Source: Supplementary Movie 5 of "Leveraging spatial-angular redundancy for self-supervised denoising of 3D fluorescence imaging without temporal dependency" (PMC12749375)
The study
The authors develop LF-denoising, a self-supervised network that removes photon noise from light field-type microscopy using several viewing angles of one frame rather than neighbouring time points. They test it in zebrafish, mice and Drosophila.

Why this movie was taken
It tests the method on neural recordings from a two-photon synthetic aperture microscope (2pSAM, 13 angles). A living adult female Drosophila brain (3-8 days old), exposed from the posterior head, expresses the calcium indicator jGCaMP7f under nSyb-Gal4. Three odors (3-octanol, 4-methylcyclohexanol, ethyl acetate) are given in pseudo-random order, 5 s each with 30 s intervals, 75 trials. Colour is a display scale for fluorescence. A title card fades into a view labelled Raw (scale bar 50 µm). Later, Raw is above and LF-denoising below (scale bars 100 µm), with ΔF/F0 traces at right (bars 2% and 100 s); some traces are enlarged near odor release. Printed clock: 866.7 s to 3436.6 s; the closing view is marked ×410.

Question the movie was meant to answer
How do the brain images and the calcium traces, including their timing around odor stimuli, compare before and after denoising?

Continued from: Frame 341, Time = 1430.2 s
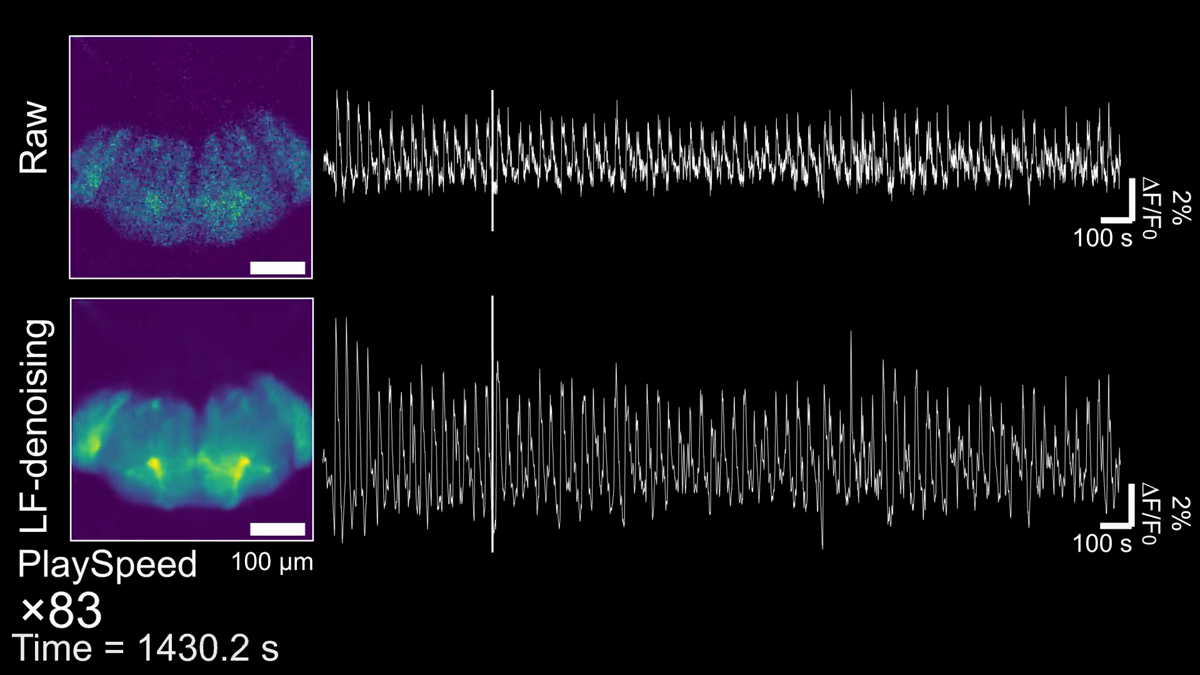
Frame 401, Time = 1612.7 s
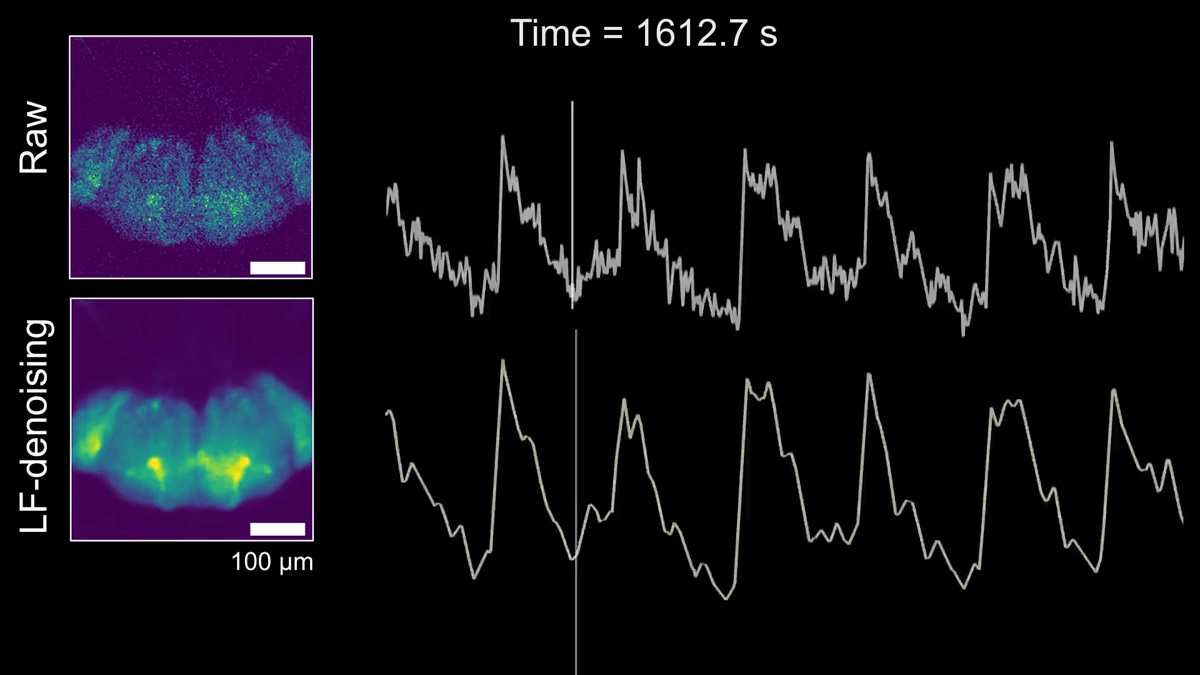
The neurons keep their steady cycle, and the enlarged traces now reveal its shape: calcium climbs within a few seconds and falls over roughly 20 s, taking the interval between cycles as 35 s. jGCaMP7f and ordinary calcium clearance are much faster than that fall, so my earlier "firing followed by clearance" is too simple. Prolonged firing, lingering odor or a slowly subsiding arousal state probably stretches it. At 1612.7 s the responding half of the brain is in its dim phase, some 30 s after it last brightened, near 1583 s. The time cursor sits only about 20 s past a trace peak, so it seems to trail the maps by roughly 10 s.

Some responses are single peaks, while others have two humps about 5 to 8 s apart. This could reflect odor-on and odor-off firing, known in fly olfactory circuits [PMC5960692], or odor-specific dynamics, but no odor marks are visible. Both traces contain these humps, so denoising did not invent them. Their peaks nearly coincide, but some denoised rises start slightly earlier and more gradually, so precise onset timing needs caution.

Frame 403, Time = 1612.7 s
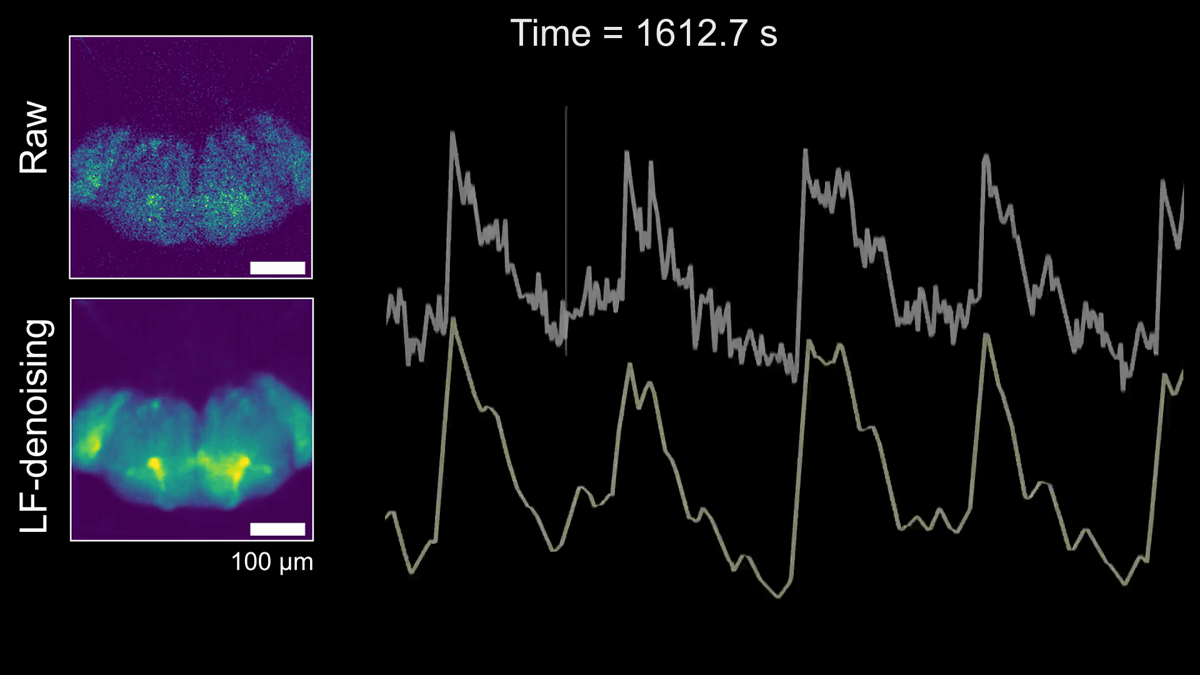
The neurons report no new activity: the clock and both maps are held at 1612.7 s while the traces are stretched. That stretch sharpens how fast the population switches on. Taking cycles as 35 s, the raw trace climbs in about 1 to 2 s, faster than my earlier "few seconds". A climb this abrupt fits many neurons being recruited together, as a sudden odor pulse would do.

The denoised trace takes about 3 to 4 s over the same rises and often starts 1 to 2 s earlier. The neurons are the same, so this lead is not anticipation of the odor. It probably reflects smoothing or coarser sampling of the plotted trace, so raw is the safer guide to onset.

Calcium also drifts upward for roughly 10 s before the next sharp rise, in both traces. The cursor places this drift after the held moment, but if the cursor trails by about 10 s, the drift ends near 1612.7 s. It could be spontaneous activity or changing arousal. One paired response has raw humps about 5 s apart, compatible with odor-on and odor-off firing, but another is nearer 8 s, so that remains a guess.

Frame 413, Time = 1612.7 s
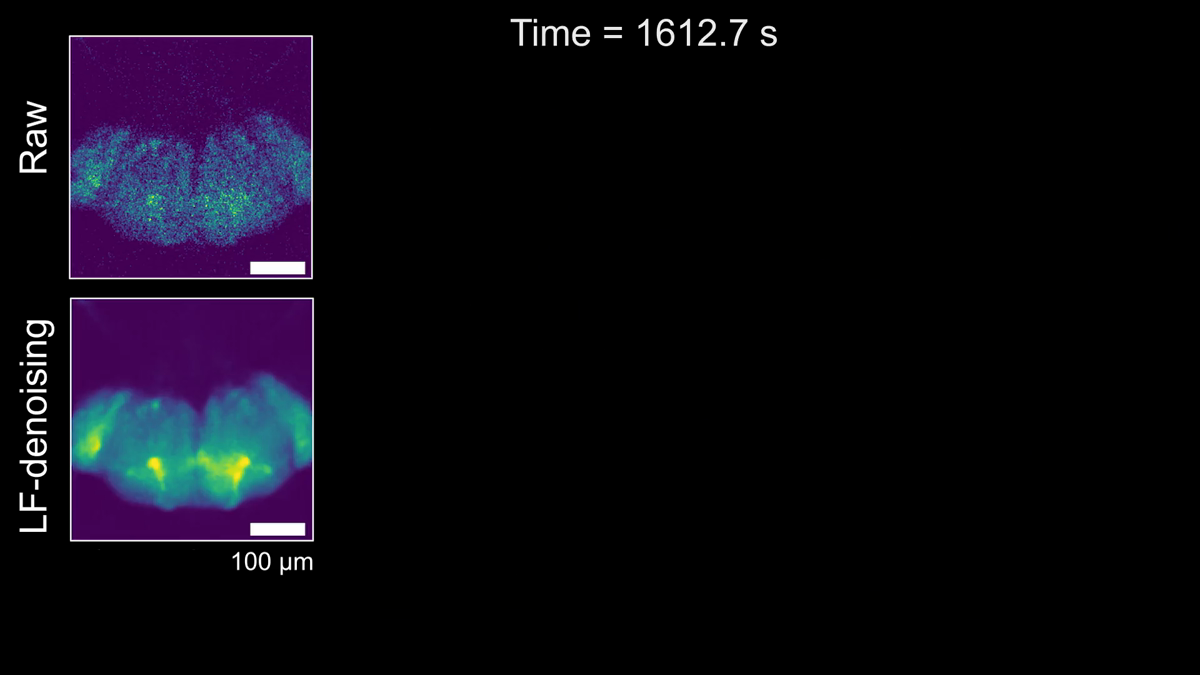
The neurons report no new activity: the clock and both maps stay at 1612.7 s, so the vanishing traces are a display fade, not firing or calcium falling to zero.

Before they fade, the two traces close in on each other and partly overlap, which tests timing better. In the larger two-humped response, which starts from a deep trough, the steep raw and denoised rises run almost together. The denoised one begins perhaps half a second sooner and peaks about half a second later. My earlier 1 to 2 s lead therefore does not apply to every response. Starting sooner and peaking later is what smoothing or coarse sampling would do to one abrupt recruitment of neurons.

This response also holds a plateau for about 6 s, with a shoulder on its decline in both traces, so its shape is probably real. Sustained firing during the 5 s odor could produce the plateau, but lingering odor or arousal remains possible without odor marks.

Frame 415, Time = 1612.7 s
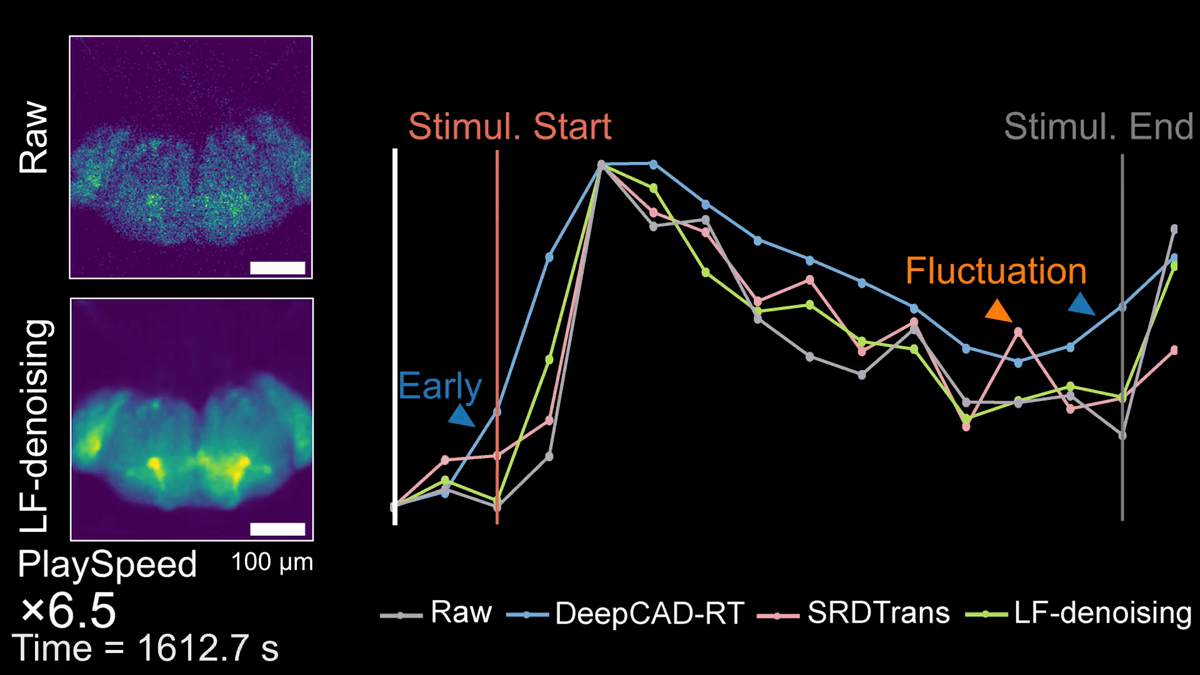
The population answers this stimulus with a fast, transient calcium response, now shown against odor timing. Taking the marked stimulus as 5 s, samples fall about 0.4 s apart. Raw calcium stays near baseline until odor start, peaks about 0.9 s later, then falls to roughly a fifth of its peak by odor end. Receptor adaptation, synaptic depression and inhibition by local GABAergic neurons could cause this decline, so my guess that sustained firing explains plateaus is weakened, at least here. Calcium jumps again in the first sample after odor end, supporting odor-off firing, though one trial cannot exclude spontaneous activity.

DeepCAD-RT rises before odor start and before odor end, which is probably temporal blending rather than anticipation, since raw stays flat. LF-denoising stays near baseline at odor start and peaks with raw, so my earlier 1 to 2 s lead does not hold here, though its first sample after onset is higher. The SRDTrans bump late in the odor is absent from raw, so it is unlikely to be firing. Shared start and peak heights suggest normalised traces, leaving amplitudes uncomparable. The maps remain held at 1612.7 s.

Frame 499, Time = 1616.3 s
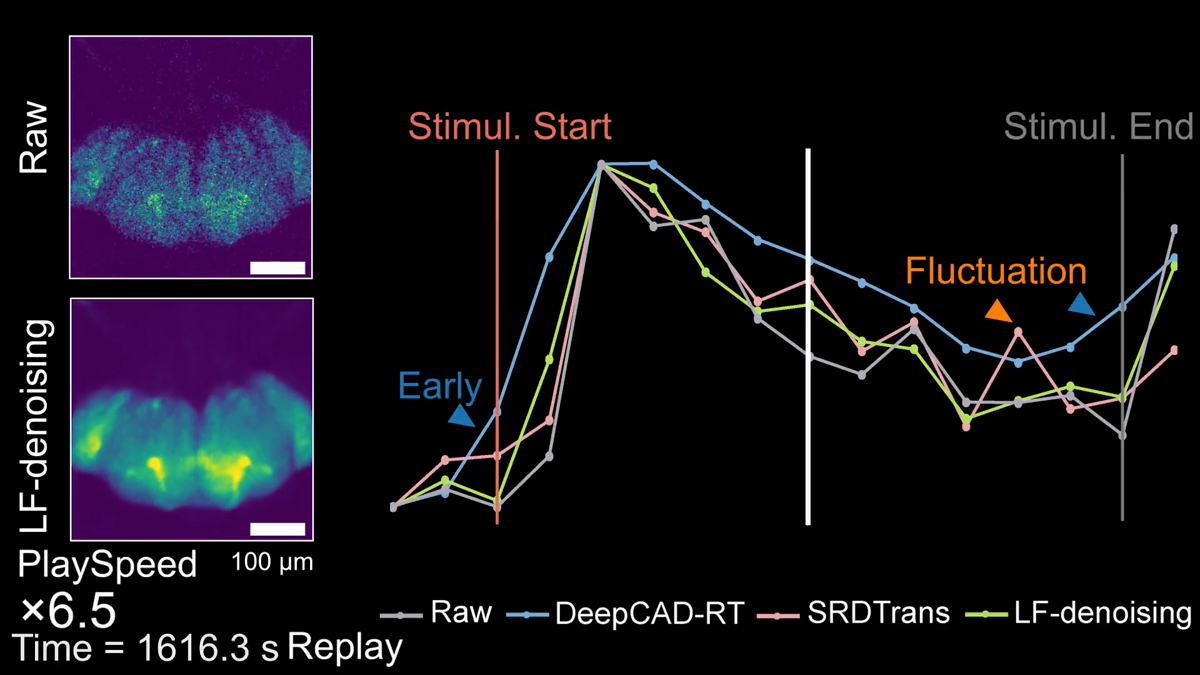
The population runs through its odor response twice, because the second pass is a replay and not another trial. Matching the clock to the trace gives about 0.43 s per sample, which places the marked stimulus near 5 s and odor start near 1613.6 s. Raw calcium peaks near 1614.5 s and roughly halves over the next 1.5 s. jGCaMP7f clears faster than that, so firing probably tapers under adaptation and inhibition and does not stop abruptly. By 1616.3 s, raw sits near 45% of its peak and LF-denoising near 60%, so timing at the peak agrees better than the decay shape.

The maps show where the response falls. By 1614.6 s the half of the central brain holding the paired bodies, away from the midline notch, brightens by about 10% in raw, then partly fades. The optic lobe bands and notch side hardly change. The increase is a broad brightening of tissue already visible and can escape the eye. It fits a widespread response in olfactory neuropils, though the cells cannot be named. The denoised map brightens more gradually, starting slightly before the raw jump and peaking near 1615.5 s, about 1 s after the raw trace; smoothing or video compression could cause that. Rising at its own clock, the map suggests that the trailing cursor, not the maps, is misplaced.

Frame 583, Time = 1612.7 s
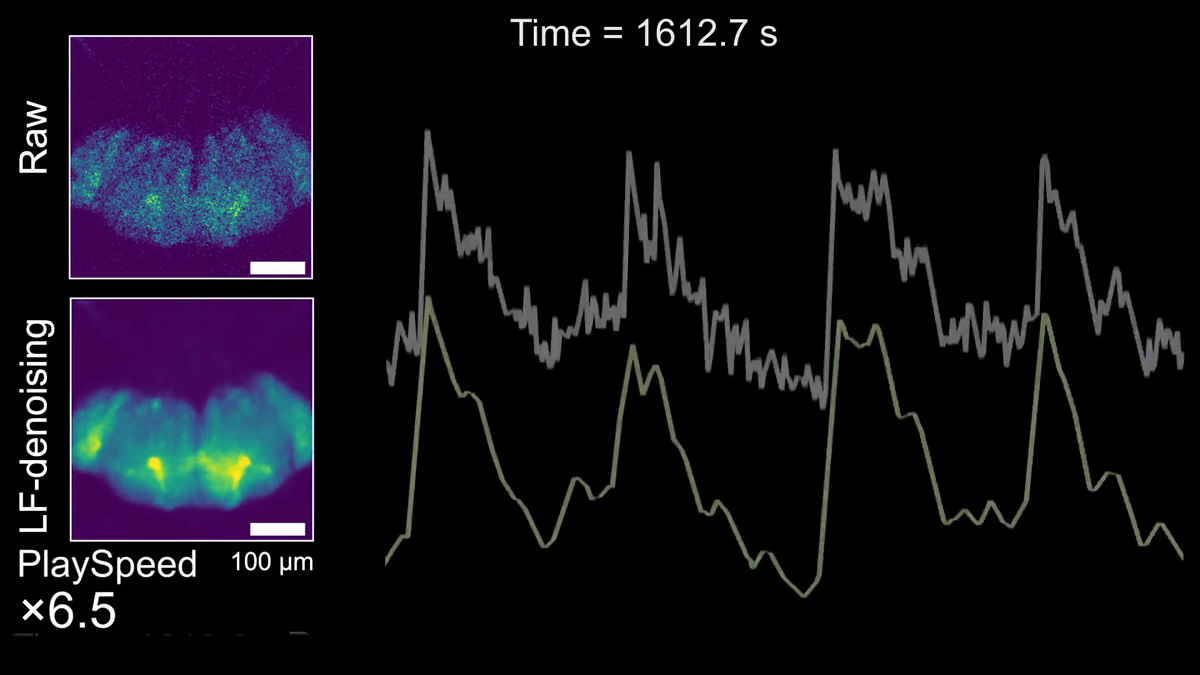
The neurons report no new activity: the replay finishes, the odor response runs once more, and then the clock and maps return to 1612.7 s as the four-response traces fade back in.

Those traces help place the enlarged trial. With cycles taken as 35 s, raw peaks in the second response lie about 4.7 s apart with a deep dip between, matching the gap between the odor-onset peak and the jump at odor end. That makes odor-off firing the likelier reading of its second hump. The first and fourth responses lack such a hump, and the third has one near 8 s, so off responses may depend on odor identity, which is not marked.

This match puts odor start at the foot of the second sharp rise, so the slow calcium climb of about 10 s precedes the odor, and spontaneous activity or arousal fits it. The maps agree, since they brighten only from about 1614 s. LF-denoising also dips far less between humps here than in the enlarged trial, so smoothing of this overview probably caused much of its early rise.

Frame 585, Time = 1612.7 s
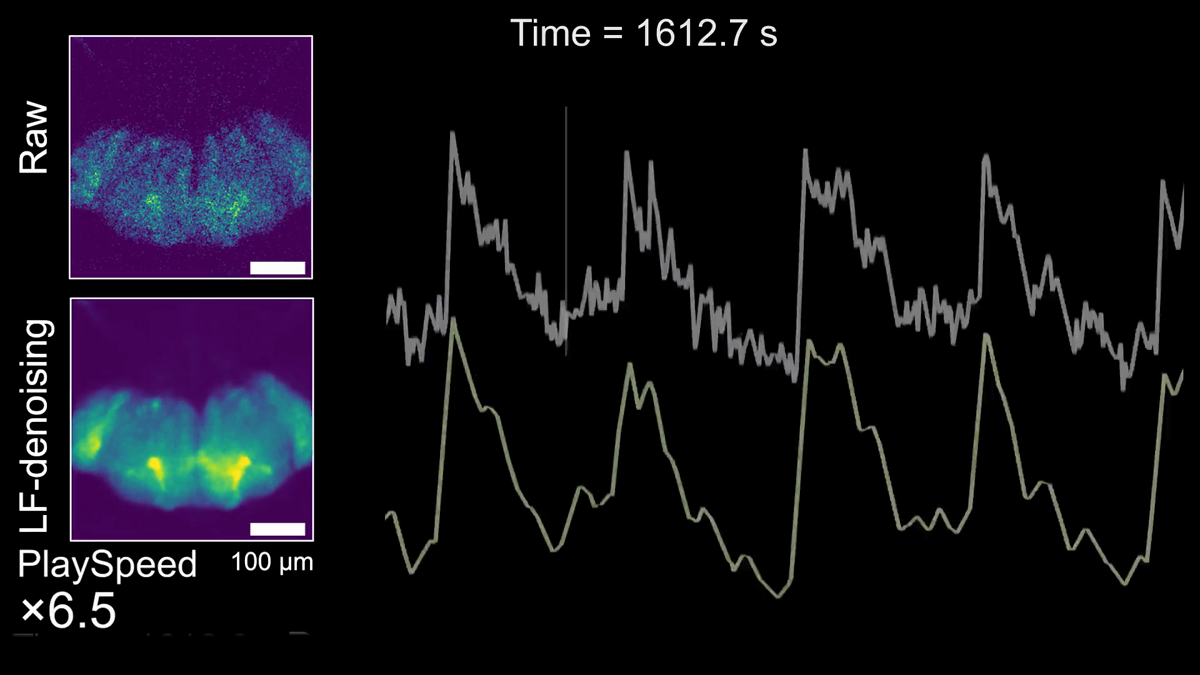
The neurons report no new activity, with the clock and maps held at 1612.7 s, but as the traces compress, a fifth response enters and shows how tightly the population follows an external schedule. The five sharp raw peaks are nearly evenly spaced, within about 1 s of the presumed 35 s cycle. Arousal or movement arising on its own would probably wander more, so odor delivery, or a valve or airflow cue tied to it, is the likelier trigger. Arousal could still shape the varied decays.

Calcium turns up again about 4 s into the fifth response, just before it is cut off, in both traces. That resembles the second response and may be another odor-off burst, perhaps to the same odor, but no labels test this.

The returning time cursor sits about 11 s before the second sharp rise, whereas the enlarged trial placed odor start about 1 s after 1612.7 s. The maps brightened about 1 to 2 s after that clock reading and the second response has the enlarged trial's double peak, so the cursor is probably drawn about 10 s too early on the trace. The slow climb then precedes the odor.

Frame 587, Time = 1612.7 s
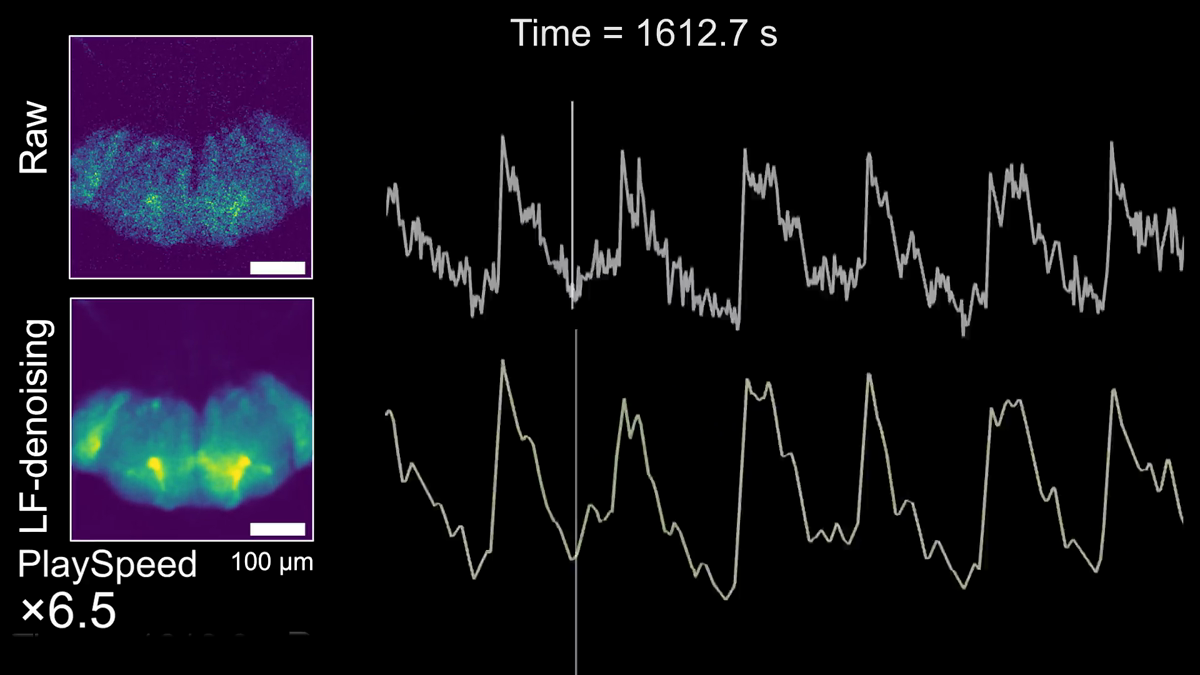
The neurons report no new activity, with the clock and both maps held at 1612.7 s, but the compressing traces now show six responses, still close to 35 s apart. The externally timed trigger therefore looks more secure.

The fifth response, previously cut off, turns out to hold calcium high for roughly 9 s in both traces before falling. My comparison with the second response was wrong: this plateau is closer to the third. The first, fourth and sixth fall soon after one sharp peak, while the second has two separated peaks. Three recurring shapes would suit three odors recruiting different mixes of onset, sustained and offset firing, but without odor labels that is a guess, and arousal could vary the decays too. A plateau outlasting a 5 s odor would need lingering odor, offset firing or persistent circuit activity.

The cursor has slid to about 14 s before the second rise without the clock advancing, so it is not a reliable time reference during this rescaling.

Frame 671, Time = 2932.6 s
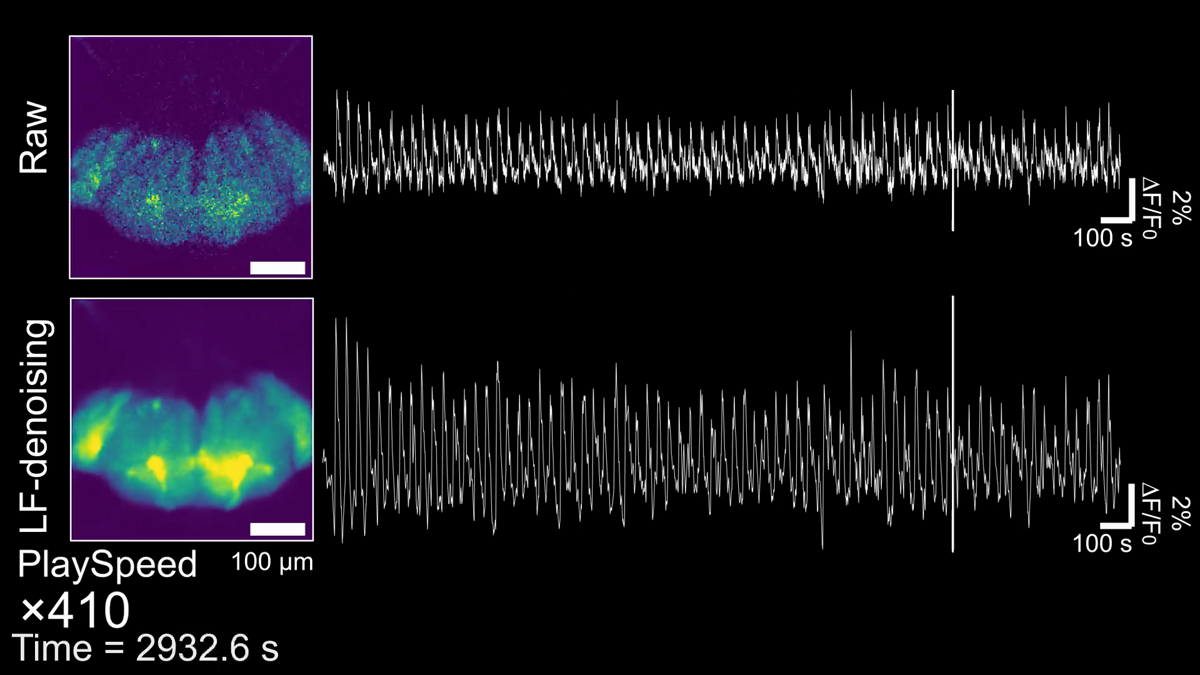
The population keeps answering its roughly 35 s schedule for another 22 minutes, about 38 cycles, with no progressive loss of response. Calcium swings soften somewhat in mid-session, then become less even from about 2500 s. An unusually deep trough comes first, and about 90 s later a peak near 2600 s reaches almost the height of the first responses, followed by several fairly large ones. Both traces contain the trough and the peak, so denoising did not create them. This recovery argues against irreversible receptor fatigue, bleaching or failing tissue as the main cause of the early drop. Reversible adaptation, a shift in arousal or movement, or a strongly driving odor fits better. My earlier idea of a settled balance was therefore too simple.

The whole brain also grows about 20% brighter in both maps, partly in one step of roughly 12 to 15% between about 2731 and 2765 s. The medial bodies, notch side and optic lobes rise by similar fractions. The ΔF/F0 traces show no such step, so a change in excitation, focus or display is more likely than a calcium rise. The larger medial body looks broader mainly because it reaches the top of the display scale. Shown maps are about 17 s apart, too sparse to follow single responses.

